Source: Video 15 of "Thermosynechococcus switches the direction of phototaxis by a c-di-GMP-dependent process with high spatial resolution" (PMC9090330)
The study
The authors film live cells of this rod-shaped, thermophilic cyanobacterium on glass at its growth temperature, and test how light colour, photoreceptors, the second messenger c-di-GMP and type IV pili (thin surface filaments that can extend and retract) contribute to movement towards or away from light.

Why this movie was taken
It is part of a bead assay for pilus activity, since the filaments themselves are not visible here. Wild-type cells on a collodion-coated coverslip at 45°C were given 200 nm sulfate-modified polystyrene beads as markers. Cells and beads are seen together in greyscale by dark-field microscopy under blue LED light (×40 objective); no lateral light is mentioned in the caption. Single panel, 42.0 × 31.5 µm (about 0.075 µm per pixel). The methods give 0.1 s between images; the printed clock runs from 00:00 to 00:29, read as minutes:seconds, which fits 300 frames. There is no scale bar.

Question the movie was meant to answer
How do the beads around the cells behave over time, in which directions do they move relative to the cell, and where on or around it?

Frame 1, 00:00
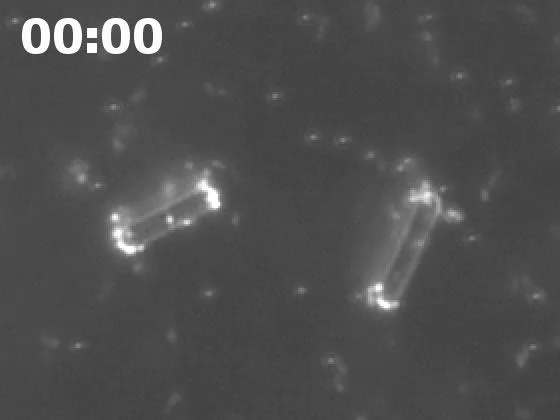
Two rod-shaped *Thermosynechococcus* cells, roughly 8 and 9 µm long, lie side-on on the collodion-coated glass, so both poles of each can be watched at once. In type IV pilus systems studied elsewhere, a membrane-spanning machine assembles pilin subunits into a filament that extends, sticks to a surface and is then retracted by ATP-driven motors. Retraction drags an anchored cell forward, or pulls in a loose object. In rod-shaped cyanobacteria these machines are often concentrated at the poles. The beads turn this invisible traction into something measurable: a bead caught by a retracting filament should travel steadily toward the machine, whereas a free one should only jitter or drift. With no lateral light mentioned, this probably tests pilus activity itself rather than a directional response.

At the start, each cell already carries strong scattering at both poles, with discrete bead-like spots there, while its flanks are mostly thin outlines with a few spots on or beside them. Polar capture before filming would explain this, but passive adhesion, or scattering by the cell ends themselves, could contribute. Other beads lie scattered several micrometres away. One frame cannot show which beads are tethered, or whether any pilus is pulling.

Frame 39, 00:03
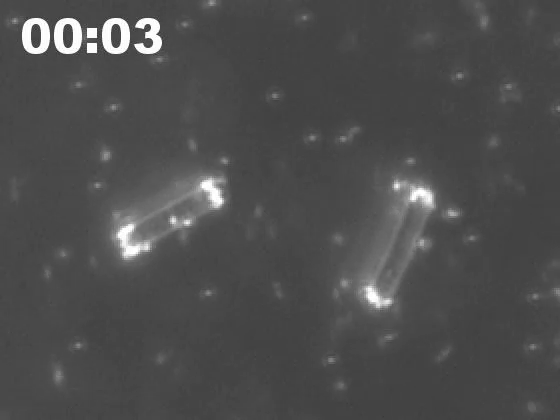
Both cells keep a crowd of beads at each pole and trade beads with their surroundings. At the right-hand cell's upper pole, several beads run straight in from about 3–4 µm to the cap at 2.4–3 µm/s, while others run out more slowly, at about 1.5–2 µm/s, as its wider-spaced cap tightens and spreads again. A free 200 nm bead in warm water would wander a few micrometres per second without holding a course. Steady runs with separate inward and outward speeds therefore fit pili retracting and extending. In *Thermus* filmed with a similar bead assay, beads came in at about 3 µm/s and went out at about 1 µm/s (PMC12393216). One bead beside the left-hand cell's flank brightens and is soon gone, as expected for a bead that was not captured.

The flanks gather no comparable crowd; the left-hand cell's two flank beads stay put. Against glass-bound beads that hold position, the right-hand cell shifts sideways by about 0.5 µm, while the left-hand cell turns a degree or more and slides about 0.2 µm along its axis. These motions are too different for stage drift. Pili pulling on the glass at both poles, partly cancelling, could explain such limited movement.

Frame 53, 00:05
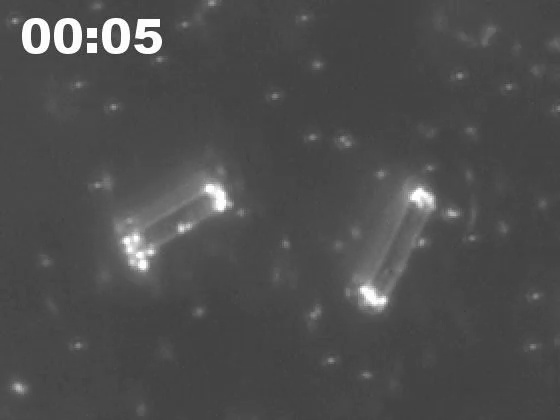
The left-hand cell lets the bead crowd at its lower pole out. The cap stays compact until about half a second before the end of this interval, then loosens into at least half a dozen resolvable beads, the outermost roughly 1 µm farther from the cell. They spread together but remain clustered, whereas free beads could disperse farther and independently. This fits beads still attached to pili that are extending, or whose retraction has just relaxed. Simple detachment is not excluded.

As the beads spread, the cell begins a broadside step towards the side they move out on. Its lower pole shifts about 0.5 µm and its upper pole about 0.3 µm, almost all in the last few tenths of a second. Both poles move the same way, so pili at both are probably pulling on that side while beads on other pili at the lower pole move out. Its two flank beads move closer together, so they are not rigidly fixed.

Meanwhile both poles of the right-hand cell draw beads in from about 4–5 µm at close to 3 µm/s, and its upper pole becomes a compact cap, as inward retraction would produce. Poles thus seem to change state independently, suggesting local control of their pilus machines.

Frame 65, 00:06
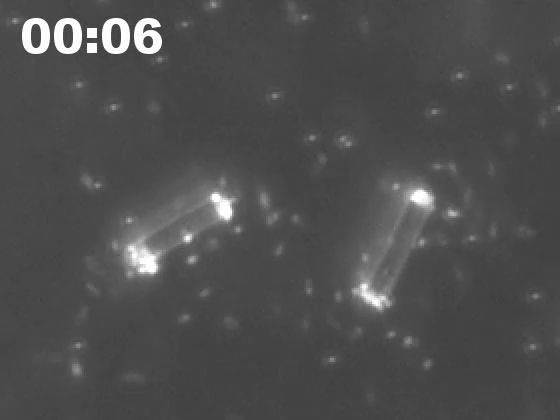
The left-hand cell draws its loosened bead crowd back, then lets it loosen again. Over about 0.3–0.4 s the outermost bright beads at its lower pole move roughly half a micrometre back across the glass towards the cell, while the pole also advances onto them, and the crowd packs into a denser cap. Since the beads move against the glass, this favours retracting pili over the detachment left open earlier. By the end the cap is lumpy again, with separate beads at its edge.

The cell also steps sideways by about 0.6–0.7 µm in just over a second, with both poles moving the same way, towards the side on which the beads had spread, and away from a glass-bound bead that stays fixed. Its flank beads ride along, now merged into one spot. Pili at both poles, anchored to the glass on the same side, could pull a rod broadside like this. The right-hand cell barely moves, so bulk drift is unlikely.

More beads now surround both cells, within a few micrometres of the poles and along the leading flank. At three of the four poles single beads run in from 3–4 µm at about 3 µm/s, so part of this halo is being pulled. The right-hand cell's lower cap frays while its upper stays compact, again suggesting independent poles.

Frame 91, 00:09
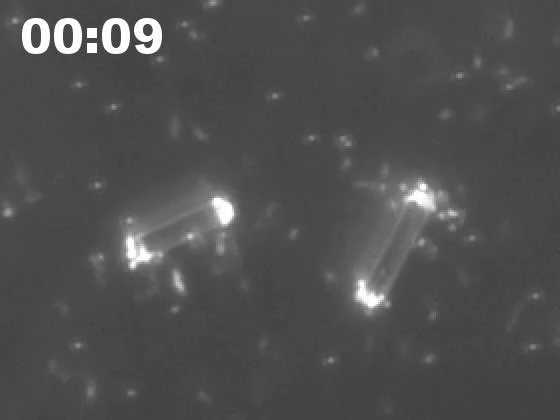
The left-hand cell sends a bright bead clump out from its lower pole while the main cap stays packed. The clump peels off the cap edge and moves away at roughly 1.5–2 µm/s to about 3 µm from the cap's centre, pauses, then steps out again towards 4 µm, changing shape and orientation. This steady stepwise travel matches the slower outward speed of other beads, so extension of a pilus that carries it is likely, although a loose tether remains possible. The clump is not drawn back here.

A single bead is pulled the other way, straight to the middle of the cell's flank. It closes steadily at about 2.3 µm/s, lands beside the merged flank bead, sits there for over a second and then leaves. Such a run ending away from the poles suggests a pilus lying along the flank, but a non-polar machine or chance cannot be excluded.

The cell also turns by about 4–6°, its upper pole moving on by roughly 0.4 µm while its lower pole gives back 0.1–0.2 µm. Unlike the earlier broadside step, this suggests that the poles now pull in different directions.

The right-hand cell's compact upper cap opens into a loose cluster reaching about 2 µm, while its lower pole sends a bead out at about 1.5 µm/s and draws another in at about 3 µm/s.

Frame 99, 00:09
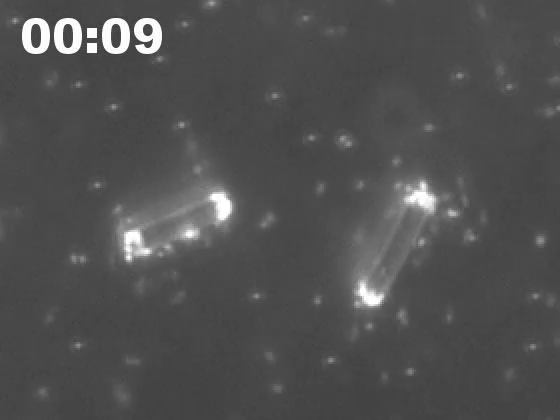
The left-hand cell takes in the bead clump that had been lingering off its lower pole. Within about 0.3 s the clump covers roughly 2.5 µm, but it lands along the flank rather than on the polar cap, shifts to mid-flank and partly over the body, then merges with the resident flank bead into one brighter spot. At 8 µm/s or so this is well above even the 3 µm/s at which pili of the thermophile *Thermus* bring beads in (PMC12393216), so recoil of a stretched tether, or diffusion followed by sticking, probably contributed. The landing site weakens my suggestion of a tether to the lower pole.

Several smaller spots now also line that flank, so it no longer stays clear.

Late in the interval, faint spots form a nearly straight row from the upper pole to a bead about 6 µm away that has just stopped moving. They may mark an extended pilus or bundle, though chance alignment is possible. Over the interval the cell shifts towards that side by about 0.3 µm at its upper pole and 0.5–0.7 µm at its lower, while the right-hand cell holds position.

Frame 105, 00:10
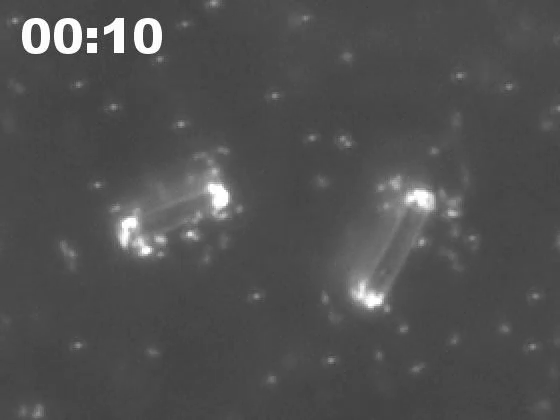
The left-hand cell pulls itself broadside across the glass. Both poles shift about 0.7–0.9 µm the same way over 0.6 s, while glass-bound beads and the right-hand cell stay put. Motion at just over 1 µm/s is slower than the inward bead runs, as expected if retracting pili are loaded by the cell's drag and adhesion, so pili at both poles probably share anchors on that side.

The flank clump does not simply ride along. It leaves mid-flank and a bright spot travels along the flank to the lower pole within about 0.4 s, gathering just off the cap, while one dimmer bead holds its place on the glass as the cell leaves it behind. This return towards the pole revives the possibility that the clump was tethered there.

The faint row off the upper pole breaks up within about 0.2 s while its far bead stays fixed, weakening my pilus-bundle reading. Beads then reappear as a loose chain up to about 2.5 µm off that pole, while the right-hand cell's upper cap tightens with clusters 1–2.5 µm to either side. Outward pilus extension fits, but incoming free beads would look similar.

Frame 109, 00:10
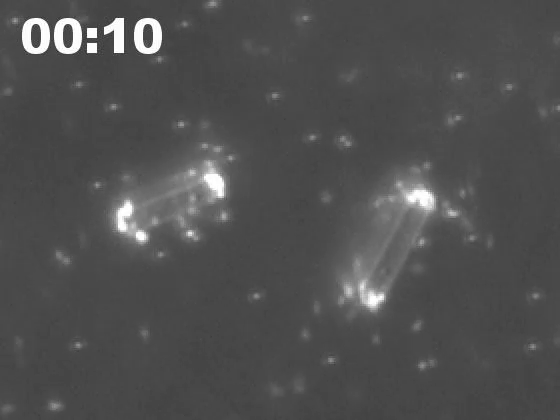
The left-hand cell keeps hauling itself broadside and speeds up. Both poles advance about 0.7–0.8 µm in the same direction within 0.4 s, fastest in the first half, while glass-bound beads and the right-hand cell hold still. At just under 2 µm/s this is about one and a half times the earlier rate, and still below the 2.4–3 µm/s of steady inward bead runs in this movie, so retraction alone could supply it. Several pili acting together, or sudden release of a trailing anchor, may contribute. Its axis turns little, so traction at the two poles is probably balanced.

The bright bead trailing the lower pole shows this pull. It lags for about 0.2 s, its gap to the cap widening by roughly 0.5 µm, then moves about 1 µm to catch up. That behaviour suggests a tether drawn taut, perhaps with retraction added. The bead left behind at mid-flank stays on the glass, confirming that its hold was lost or slack.

The right-hand cell's lower cap opens outward by 1–2 µm on one side without moving the cell, as pilus extension or arriving free beads could do.

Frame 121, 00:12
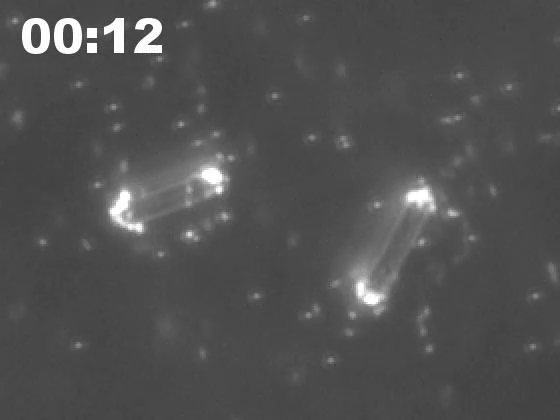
The left-hand cell now moves in a start-stop way. After its fast haul it slows and nearly stalls for several tenths of a second, then lurches broadside in the same direction as before, both poles covering about 0.3 µm within the last 0.2 s while glass-bound beads and the right-hand cell hold still. Pili still anchored ahead were probably pulling against a trailing adhesion that then let go, although newly attached pili starting to retract would look alike.

During the stall, the bead trailing its lower pole joins the cap through a continuous arc of spots, and this arc rides along in the lurch, so these beads are firmly held. Faint beads also stand off both poles on the leading side, where extended pili would be expected, but free beads could lie there too.

The right-hand cell sends beads out from its lower pole at a steady rate of nearly 2 µm/s, to between 5 and 6 µm from the cap's centre. For the last few tenths of a second a string of four or so beads is already moving back towards the pole. An extending and then retracting pilus or bundle would do this. Its frayed cap packs together meanwhile without moving the cell.

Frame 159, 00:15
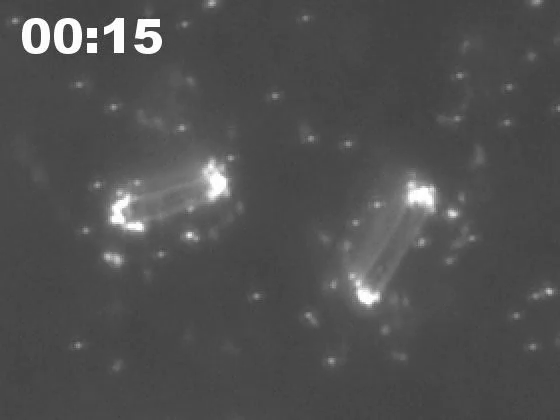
The right-hand cell draws in the bead string that stood off its lower pole. Over the first second or so the beads keep together and close from about 5 µm to the cap at about 2.7 µm/s. Further beads then run out at about 1.5 µm/s and back in at up to 3 µm/s while the cell stays put. Steady travel in both directions is what pilus extension and retraction at a fixed pole would produce.

The left-hand cell stops hauling itself broadside. Its lurch runs on by about 0.3 µm, then its upper pole swings back by 0.7–0.9 µm against glass-bound beads, while its lower pole ends close to where it began. The forward pili have probably let go or slackened at the upper end, letting rear anchors pull or recoil. That pole meanwhile lets beads out to about 2–3 µm, then packs most of them into a broader cap within roughly 0.6 s.

A bright clump also approaches the left-hand cell's lower pole, but unevenly. It wanders about 6–7 µm away, closes to about 4 µm in under half a second, hovers, and stops about 2.5–3 µm from the cap's edge. Unlike the string, it keeps neither a course nor a speed, so diffusion is the better reading.

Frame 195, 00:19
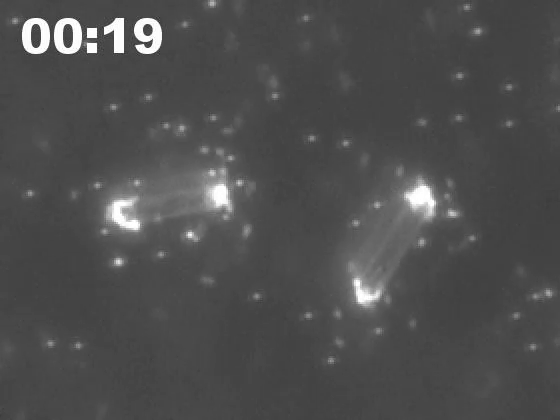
The left-hand cell continues to swing back. For the first 1.2 s both poles retreat together by about 0.3–0.6 µm; then the rod turns about its middle by roughly 7°, the upper pole retreating another 0.4 µm or so while the lower pole moves forward by about as much. Rear anchors recoiling first at both ends, followed by pili pulling in opposite directions at the two poles, would explain this change. The right-hand cell barely shifts.

As the left-hand cell's upper pole withdraws, it lets beads out on its former leading side. Some run steadily outward at about 2 µm/s to beyond 5 µm, faster than the cell retreats, which fits extension of pili that carry them. Several others then hold still on the glass while the remaining cap compacts, so those tethers were lost or slack.

The lower pole's frayed cap draws into a smooth crescent. The clump that approached earlier settles and stays fixed, which argues against retraction pulling it in, yet a bead beside it runs from nearly 4 µm into the cap at about 3 µm/s. Being near a pole is not enough; only some beads are pulled.

The right-hand cell's two poles each send beads out at 1.5–2 µm/s and draw others in at 2–3 µm/s. Its flanks still gather no crowd.

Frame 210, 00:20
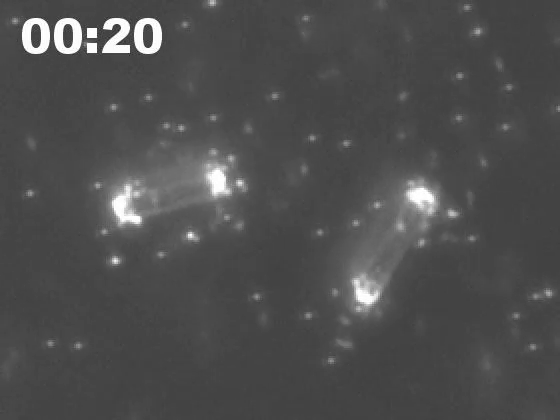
The left-hand cell gathers in loose beads at its upper pole, then moves broadside towards the side they came from. Over roughly the first second, spots lying about 1–2 µm off that side of the pole form a short chain and merge into the cap, while neighbouring glass-bound beads hold position. This sequence looks like retraction of tethered beads. If some are the beads shed earlier, "lost tethers" was too strong and slack ones had survived. Untracked diffusion into the cap remains possible.

The upper pole creeps and then lurches, covering about 1.1 µm in all, roughly half of it in the last 0.2 s. The lower pole follows by only about 0.5 µm, so the rod also tilts slightly. Retracting pili anchored on that side, working against an adhesion that finally gives, would explain the late jump. The lower pole's smooth crescent breaks into lobes during it.

The right-hand cell stays put while its lower cap spreads about 1 µm along one flank and partly repacks. One bead now also rests on its body near the upper pole.

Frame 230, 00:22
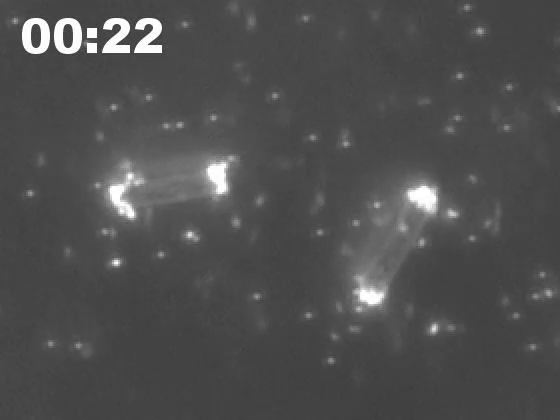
The right-hand cell reels in a bright clump at its lower pole. The clump closes from nearly 9 to about 5.4 µm from the cap's centre in 1.2 s, moving inward in every frame at about 2.8 µm/s. A free bead would jitter several times more than this track does, so a retracting pilus is the likely cause. The pole itself swings about 0.3 µm towards that side late in the interval, as if other pili there were pulling on the glass, and its ring-like cap becomes compact.

The left-hand cell evens out its earlier lopsided step. Its lower pole follows in the same direction by about 0.9 µm, almost all in the first second, while its upper pole adds only 0.2–0.4 µm, so the rod swings back by about 5° and then stalls. Retracting pili at the lower pole, or release of an adhesion behind it, would explain the delayed catch-up.

Its upper pole packs its loose halo into a taller cap over about a second, and at least one bead runs in from 3.3 µm at 2.7 µm/s, as retraction would produce. One neighbouring bead on the leading side never moves, even as the cap reaches it, so being close to a pole is not enough to be pulled in. The lower cap stretches out a lobe on its trailing side, perhaps on lagging tethers.

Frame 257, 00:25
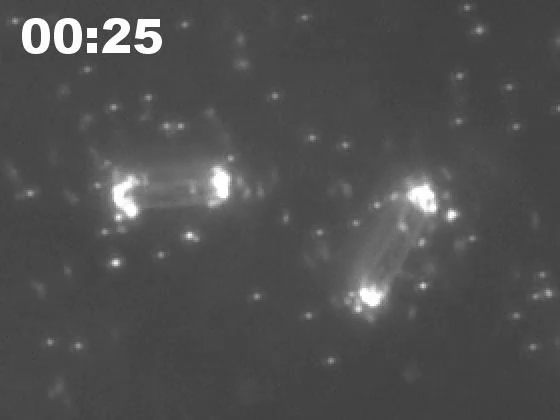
The right-hand cell brings its clump home. The clump continues from about 5.4 µm to the lower cap in roughly 1.5 s, inward in every frame at about 2.7 µm/s, and a second, fainter bead follows from about 4.4 to 1.3 µm at 2.4 µm/s. A lobe beside the cap is then gone as the cap compacts. Two straight, steady tracks ending at one pole, at the speed of bead retraction measured in *Thermus* (about 3 µm/s; PMC12393216), make pilus retraction by far the best reading. One bead shed on the way settles on the glass.

The left-hand cell's lower pole runs one bead through a whole cycle. The bead leaves the cap at about 1.5 µm/s, reaches roughly 3 µm from the cap's centre beside a glass-bound bead, pauses, and returns at about 2.4 µm/s into the crescent. This is extension, a halt and retraction seen on a single bead.

The left-hand cell meanwhile slackens its broadside advance. Its upper pole sinks back gradually, by about 0.5–0.6 µm, while its lower pole nearly holds. Forward pili releasing, or rear anchors recoiling, would explain this slow swing. The upper pole lets beads out beyond its tip to about 2 µm. A bead also settles on the body near that pole and stays, so capture elsewhere can be passive.

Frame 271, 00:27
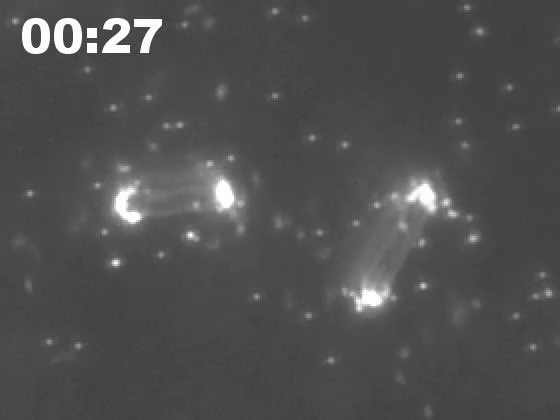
The left-hand cell gives back more of its earlier advance, one pole after the other. Its lower pole backs off by about 0.5 µm, mostly in the first 0.7–0.9 s while the upper pole nearly holds; the upper pole then follows by 0.6–0.8 µm, against fixed glass-bound beads. Slackened forward pili with recoiling rear anchors could explain this. A few faint spots now stand 1–2 µm off the upper pole on the side it moves towards, and one bead runs into that pole from about 4 µm at 3 µm/s, so active pulling is also possible.

The lower pole packs its trailing beads into a smooth crescent while others spread and remain off its former leading side, so one pole may hold pili in different states. The body bead I said stayed shifts across the cell's width, perhaps because the cell rolls.

The right-hand cell stays put. Its lower cap gathers within about half a second, then frays. Near its upper pole, the bright clump splits into an outward string, and several beads move out steadily at 1.5–1.8 µm/s, some to nearly 6 µm. Pilus extension explains this better than release followed by diffusion, which would not hold one speed and direction.

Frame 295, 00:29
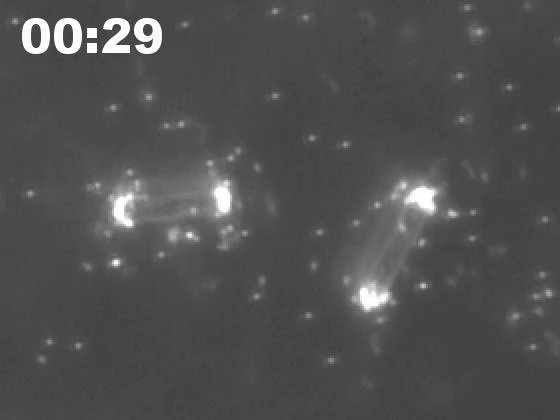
The left-hand cell lets a bright clump out at the very start of this interval. Its lower crescent stretches a tip, which peels off, then hovers within 1–2 µm of the pole and the adjoining flank for nearly two seconds before swinging out to 2–3 µm and blurring. It is neither lost at once nor drawn back, so a loose tether is likely, though not proved.

The cell itself keeps giving ground slowly. Both poles retreat about 0.3–0.4 µm broadside, while glass-bound beads hold still. The body bead rides along, so it is attached to the cell. Gentle pilus traction on that side, or recoil of rear anchors, would explain this creep. On the side it moves towards, the upper pole gathers loose beads into a lobe against its cap within about a second, then lets beads out again to 2–3 µm. This resembles retraction followed by extension. The lower pole leaves one bead fixed on the glass.

The right-hand cell's lower pole sends a bead out to about 4 µm at 2 µm/s and, about a second later, draws one in from the same distance at 2.7 µm/s, without clear net travel of the cell. One bead of its upper string stays fixed, as a bead that sticks to the glass after being carried out would. Overall, in-and-out bead traffic centres on the poles, supporting polar pilus activity.

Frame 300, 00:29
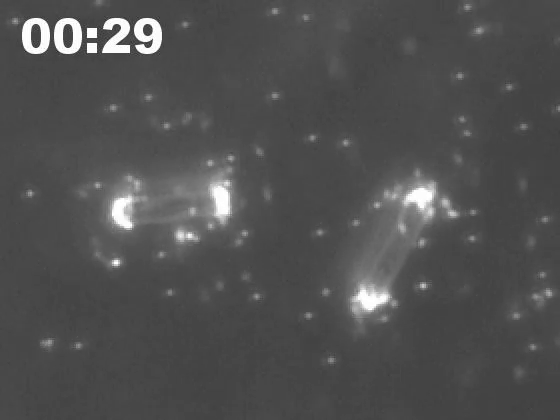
The left-hand cell packs beads back onto its upper pole, probably some of those it had just let out. A loose group about 1.5–2 µm off one side of the cap blurs, closes up and becomes a tail on the cap within roughly 0.3 s, while a neighbouring bead stays fixed. Retracting pili would produce this. The implied 4–5 µm/s is above the 2–3 µm/s of the steady inward runs at these poles, so slack-tether recoil or diffusion probably helped. Both poles move no more than about 0.2 µm, so any pulling here acts on beads without hauling the cell. Its lower pole keeps its crescent.

The clump off the mid-flank settles beside a fixed bead, about 1 µm from the cell, without being drawn in.

The right-hand cell stays put as its upper pole loosens a side cluster into a row and a short chain appears on the other side, while its lower cap frays. The last frames thus still show inward and outward traffic at different poles, mostly outside the flanks.

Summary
Type IV pili, inferred here because they cannot be seen, extend, attach and retract. A retracting pilus can pull in loose beads or drag the cell towards anchors on the glass. Both cells keep dense bead caps at both poles from 00:00 to 00:29 and trade beads with their surroundings throughout. Many beads run straight in at about 2.4–3 µm/s and straight out at about 1.5–2 µm/s. The left-hand cell loosens and regathers its lower cap at 00:05–00:06 while stepping broadside. Between 00:09 and 00:12 it hauls itself almost broadside by 2–3 µm, at about 1–2 µm/s and then in a lurch, while glass-bound beads stay fixed. It swings back and turns (00:13–00:19), advances again (00:20–00:22), then slowly gives ground (00:25–00:29). Its centre ends about 1 µm from its start and it has turned by roughly 20°. The right-hand cell shifts one pole by about 1 µm before 00:09, then creeps only a few tenths of a micrometre either way while its poles keep cycling beads. Polar pilus extension and retraction explain this best. Diffusion, passive adhesion and elastic recoil also act, and explain some events.

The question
Beads move both towards and away from the cells, mainly within about 5 µm of either pole, along straight paths. Inward runs are faster than outward ones at each pole, and far fewer such runs occur in most open areas. The clearest inward run is at the right-hand cell's lower pole, where a clump travels from nearly 9 µm to the cap at 00:21–00:24, inward in every frame at about 2.8 µm/s, with a second bead following. A bead string is drawn into the same pole at 00:12–00:13. One bead makes a full out-and-back trip at the left-hand cell's lower pole at 00:24–00:25. The flanks gather no lasting crowd, although one bead ran straight to mid-flank at 00:06–00:07 and a clump landed there around 00:09. Some beads near poles never moved. Steady travel at two different speeds is not what free diffusion gives. It matches a similar assay in *Thermus* (about 3 µm/s in, 1 µm/s out; PMC12393216), and labelled pili in another movie of this study stand out from both poles. Without a bead assay on a pilus mutant, it still cannot prove that pili move every bead.

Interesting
1. The left-hand cell travels broadside and reverses (00:09–00:22). Perpendicular movement with pili on one side of both poles is known in this species (PMC12288463), so direction would depend on which side of each pole is active. The motion is certain; the cause is probable. Labelled pili or traction-force imaging, alongside pole tracking, could test it.

2. The right-hand cell cycles beads while staying nearly still (00:12–00:29). Balanced pulling, strong adhesion or failure of its pili to grip the glass could separate bead handling from locomotion. The contrast is clear, but with two cells the explanation is a guess. Varying the coating, or freeing the cell with optical tweezers, would help.

3. Beads come in faster than they go out, at every pole. Different rates of the retraction and extension motors would explain this, and confidence in the two speeds is fairly high. A few inward jumps reach 4–8 µm/s (00:09, 00:29), where recoil or diffusion may assist. Faster imaging of sparse beads, with retraction- and extension-motor mutants, could separate these.

4. One bead ran straight to mid-flank at about 2.3 µm/s (00:06–00:07), away from the polar machines. A polar pilus lying along the flank is a guess; imaging beads and labelled pili together would show it.

